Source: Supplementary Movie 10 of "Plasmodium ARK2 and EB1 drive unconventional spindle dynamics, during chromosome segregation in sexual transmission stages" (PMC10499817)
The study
The authors tag or disrupt the kinase ARK2 and the microtubule-binding protein EB1 in the rodent malaria parasite Plasmodium berghei, and examine where the proteins are and what they do in the sexual stages. In male gametogony, an activated male gametocyte replicates its genome from 1N to 8N within minutes, without nuclear division between rounds.

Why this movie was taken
It is part of the basic description of EB1 in living male gametocytes. EB1 is tagged with GFP at its own gene (green); blue is DNA, stained with Hoechst dye according to the matching figure. No gene is knocked down or deleted in this line. The movie is a single view of a gametocyte purified from mouse blood and put in ookinete medium to activate it, filmed in the period 1 to 2 min after activation by fluorescence microscopy with a ×63 oil objective. There are 13 frames; no clock or scale bar is visible in the frames supplied, and the frame interval and pixel size are not stated for this movie.

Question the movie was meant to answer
Where is EB1-GFP relative to the DNA at this stage, and does its distribution or shape change over time, and how?

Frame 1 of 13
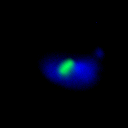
The cell is a male gametocyte just triggered to leave its resting state. In the mosquito, a temperature drop and xanthurenic acid trigger this; ookinete medium mimics those cues. Within about ten minutes the gametocyte normally replicates its genome three times and releases eight flagellated gametes. Mitosis is closed: spindle microtubules assemble inside an intact nuclear envelope from plaques at the spindle poles, while linked basal bodies on the cytoplasmic side build axonemes. Most EB1 proteins track growing microtubule plus ends, but EB1 of the related P. yoelii has lost this; it is dispersed in the nucleoplasm before activation, then coats spindle microtubules along their full length (PMC10199041). This movie asks where EB1 sits during the first minutes, and whether it reorganises as the first spindle would be forming.

EB1 is already concentrated in one short, thick rod, with little signal elsewhere in the cell, so most of the detectable protein appears gathered on a single structure. The rod lies within the broad Hoechst-stained region, beside the strongest DNA signal, and Hoechst dips slightly beneath it, as if chromatin were partly excluded. The main DNA is one mass; a small, dim Hoechst spot at its margin could be organellar DNA or lie outside the cell. An early intranuclear spindle, or microtubules about to become one, is the rod's likeliest identity. Without tubulin or pole markers that remains an inference, and blur probably thickens the rod and hides fine structure.

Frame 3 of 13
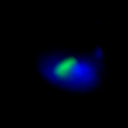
The EB1-coated structure is probably beginning to lengthen, as expected if an early spindle is extending by microtubule growth, by motors sliding antiparallel microtubules apart, or both. Over these frames the EB1 rod extends at both ends to roughly a quarter longer, and its long axis tilts slightly. EB1 also becomes less evenly bright: the middle stays strongest while the ends fade, as if a similar amount of protein were spread along a longer bundle.

The caution is focus: the Hoechst-stained region also widens and softens, so defocus or a tilting structure could account for some of the apparent growth and dimming, and bleaching for some of the dimming. Later frames must show whether the lengthening continues.

The DNA remains one mass, its densest part still against the rod's flank, so no chromatin separation accompanies the change. EB1 remains along the whole structure rather than resolving into end spots, which supports the earlier reading of lattice-wide association.

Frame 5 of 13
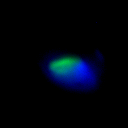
The EB1-coated structure keeps lengthening while it swings round, as expected if an early spindle is extending and repositioning along one side of the nucleus. It turns steadily by about 25° and ends nearly a third longer. Its edges are relatively crisp midway through, so blur alone is unlikely to explain the first part of the change, though tilt could still alter its apparent length.

EB1 also becomes asymmetric across its width: a bright ridge persists on the side away from the DNA, while weaker signal spreads inward over the Hoechst-stained region. The ridge is probably the densest microtubule bundle. The inward signal could be microtubules splaying towards chromatin, a broad bundle seen obliquely, or EB1 in the nucleoplasm, and softer focus at the end exaggerates it.

The Hoechst outline turns the same way, but by no more than about half as much. The nucleus or cell rolling may therefore supply part of the turn, while the rest looks like a change in the structure's angle relative to the nucleus. The densest DNA now lies nearer one end of the structure, yet remains a single mass, giving no sign of chromatin separation.

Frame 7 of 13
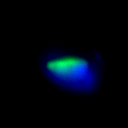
The EB1-coated structure spans still more of the nucleus, fitting continued extension of an early spindle. Its visible length grows by roughly a fifth, mostly at the end beside the densest DNA, which reaches along that chromatin's edge before the opposite end advances slightly. The structure also keeps turning, so part of the gain may be a tilted bundle coming to lie flatter in the focal plane.

EB1 signal looks much brighter by the end. More EB1 may be binding as microtubules are added, but the outline also sharpens and the display level seems to shift between frames, so the rise can be read neither as binding nor as evidence about bleaching.

EB1 remains continuous, strongest along the middle and weaker toward the DNA-side end. The inward haze persists in this sharper view and now covers the densest DNA, still on one side of the ridge only. That makes defocus alone a less likely explanation, though out-of-plane microtubules or nucleoplasmic EB1 remain possible. The DNA stays one mass, so the structure extends without visible chromatin separation.

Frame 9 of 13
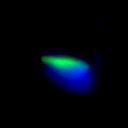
The presumed early spindle is becoming longer, slimmer and straighter, as expected if its microtubules are growing or sliding apart. The EB1-coated structure gains nearly a fifth in length. This time most of the extension is at the end away from the densest DNA, so lengthening is not confined to one end. Signal softens and dims midway, then recovers. The two sharper views bracketing that blur still differ in length, so defocus is a poor explanation, although continued turning means tilt may contribute.

EB1 remains continuous but peaks along the middle and fades at both ends, most clearly at the newly extended one. The ends probably contain fewer microtubules. Because Plasmodium EB1 binds along the microtubule wall rather than at plus ends (shown in P. yoelii, PMC10199041), the bright middle could mark where most microtubules overlap, but this view cannot resolve their arrangement.

The weaker inward signal narrows, perhaps as splayed microtubules gather into the bundle or as the view becomes more side-on. Hoechst still shows one DNA mass, although it could not reveal kinetochores separating within it.

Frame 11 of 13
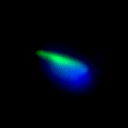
The presumed early spindle is still extending, probably by microtubule growth or sliding. The EB1-coated structure lengthens by a little over a tenth, almost all at the end away from the densest DNA, as it also turns. Because its DNA-side end scarcely advances, that end may be held or blocked while the other is pushed out. Signal blurs and dims partway, but the ends of the interval are both fairly sharp, so defocus alone does not explain the gain; tilt still might.

The advancing end is now a narrow, dimmer arm reaching the faint edge of the Hoechst signal. It may be pressing near the nuclear envelope, but without an envelope marker this cannot be tested. EB1 remains continuous, with its peak still partway along rather than at a tip.

The weaker inward signal broadens again over the DNA, so its earlier narrowing was not a lasting gathering of splayed microtubules and probably reflects viewing angle, focus or nucleoplasmic EB1. The DNA remains one mass.

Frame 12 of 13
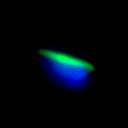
The presumed early spindle now looks close to symmetrical, with a bright EB1-rich middle and a dimmer, narrower arm on each side, as expected of a bipolar bundle whose microtubules overlap most in the centre. The EB1-coated structure lengthens by under a tenth. Its DNA-side end moves outward and becomes distinct, while the opposite end shifts slightly the same way. This weakens my earlier suggestion that the DNA-side end was held or blocked.

The densest Hoechst signal moves the other way, so that this arm now projects past it, toward the edge of the nuclear region. The nucleus may have rolled, uncovering an arm that overlapped the chromatin, so one step does not establish new growth. The structure's angle barely changes, but tilt in depth remains possible.

The inward EB1 haze stays about as strong over the DNA as before in this equally sharp view, so it is not simply blur; a nucleoplasmic pool or out-of-plane microtubules would fit. EB1 remains continuous without tip-only enrichment, and Hoechst still shows one DNA mass beside the bundle.

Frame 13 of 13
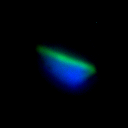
The presumed early spindle ends the movie spanning the whole nuclear region, with EB1 along its length. The EB1-coated structure lengthens by between a tenth and a fifth, with both ends moving outward, and it turns slightly. However, EB1 also dims sharply and its edges soften, so blur explains some of this last gain, and the dimming need not mean EB1 is leaving the microtubules. The inward haze spreads wider with the blur. Focus therefore changes its extent, but it was also present in the sharper views and only on the DNA side, which points to a real weaker EB1 population there.

Across the movie, the rod became a slender bar about three times as long. That exceeds the frame-to-frame focus changes, so real extension by microtubule growth or sliding is likely, though progressive flattening into view could contribute. EB1 still peaks near the middle, not at the tips. In other P. berghei work, the kinetochore protein NDC80 goes from one focus to a bridge across one side of the nucleus by 2 min after activation (PMC7340582), so EB1 could be following kinetochores as well as microtubules. The main DNA remains one mass beside the bar, and Hoechst brightness here cannot measure replication.

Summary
An activated male gametocyte must replicate its genome and segregate the copies inside an intact nuclear envelope, using spindles that assemble within the nucleus. This movie, taken 1–2 min after activation, probably shows the first spindle being extended. With no clock or stated interval, only frame order is available.

At frame 1, EB1 is gathered on one short, thick rod beside the densest DNA, covering about a third of the nuclear region along its axis. By frame 5 the rod has lengthened and swung round, with weaker EB1 signal spreading over the DNA. By frame 9 it is longer and slimmer, and by frame 11 a narrow, dim arm reaches the edge of the Hoechst region. At frame 13 a slender bar about three times its starting length spans the nuclear region. Microtubule growth, antiparallel sliding or both could drive this, although a bundle tilting into the focal plane could contribute. The main DNA remains one mass throughout, so no chromatin separation is visible.

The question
EB1 lies on a single elongated structure within or along one flank of the Hoechst-stained region, next to the densest DNA. Its distribution does change: a compact rod (frame 1) becomes a longer, turned, unevenly bright structure (frames 5 and 9), then a bar across the nuclear region (frames 11 and 13). EB1 stays continuous along it, strongest near the middle.

The movie clearly answers where EB1 is and that its shape changes. It only partly answers how, because focus and rotation vary, depth is not sampled, and no tubulin, pole or kinetochore marker identifies the structure. Other work supports the spindle reading: P. yoelii EB1 coats spindle microtubules along their full length (PMC10199041), and in another movie of this study an EB1 bridge splits into two at 2–3 min. Brightness changes cannot be read as binding or release, since the display level varies between frames.

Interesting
EB1 peaks centrally and fades toward both ends. Plasmodium EB1 does not track plus ends (shown in P. yoelii, PMC10199041), so this more likely reflects microtubule number or overlap, or kinetochore-associated EB1. The pattern is fairly secure; its cause is not. Expansion microscopy with tubulin and NDC80, plus pole markers, could distinguish them.

The structure turns in one overall direction through nearly 70° while the Hoechst outline turns about 30° the same way. The bar thus goes from lying at roughly 45° to the nucleus's long axis to nearly parallel with it. Rolling of the nucleus may explain part of the turn; the spindle may also reorient as its poles move along the envelope. I am confident of the turn but not its source. Three-dimensional imaging with envelope and basal-body markers would separate them.

A weaker EB1 signal appears on the DNA side around frame 5 and persists in later sharp views. It could be nucleoplasmic EB1 or out-of-plane microtubules; optical sections would tell.

No distinct EB1 fibre appears away from the nuclear region. This fits P. yoelii, where EB1 did not associate with axonemes (PMC10199041), but here axonemes may simply be absent, too faint or out of focus. My confidence that this movie alone shows selectivity is low to moderate. Imaging EB1 with tubulin and an axonemal marker such as kinesin-8B, through depth and into later minutes, would test it.

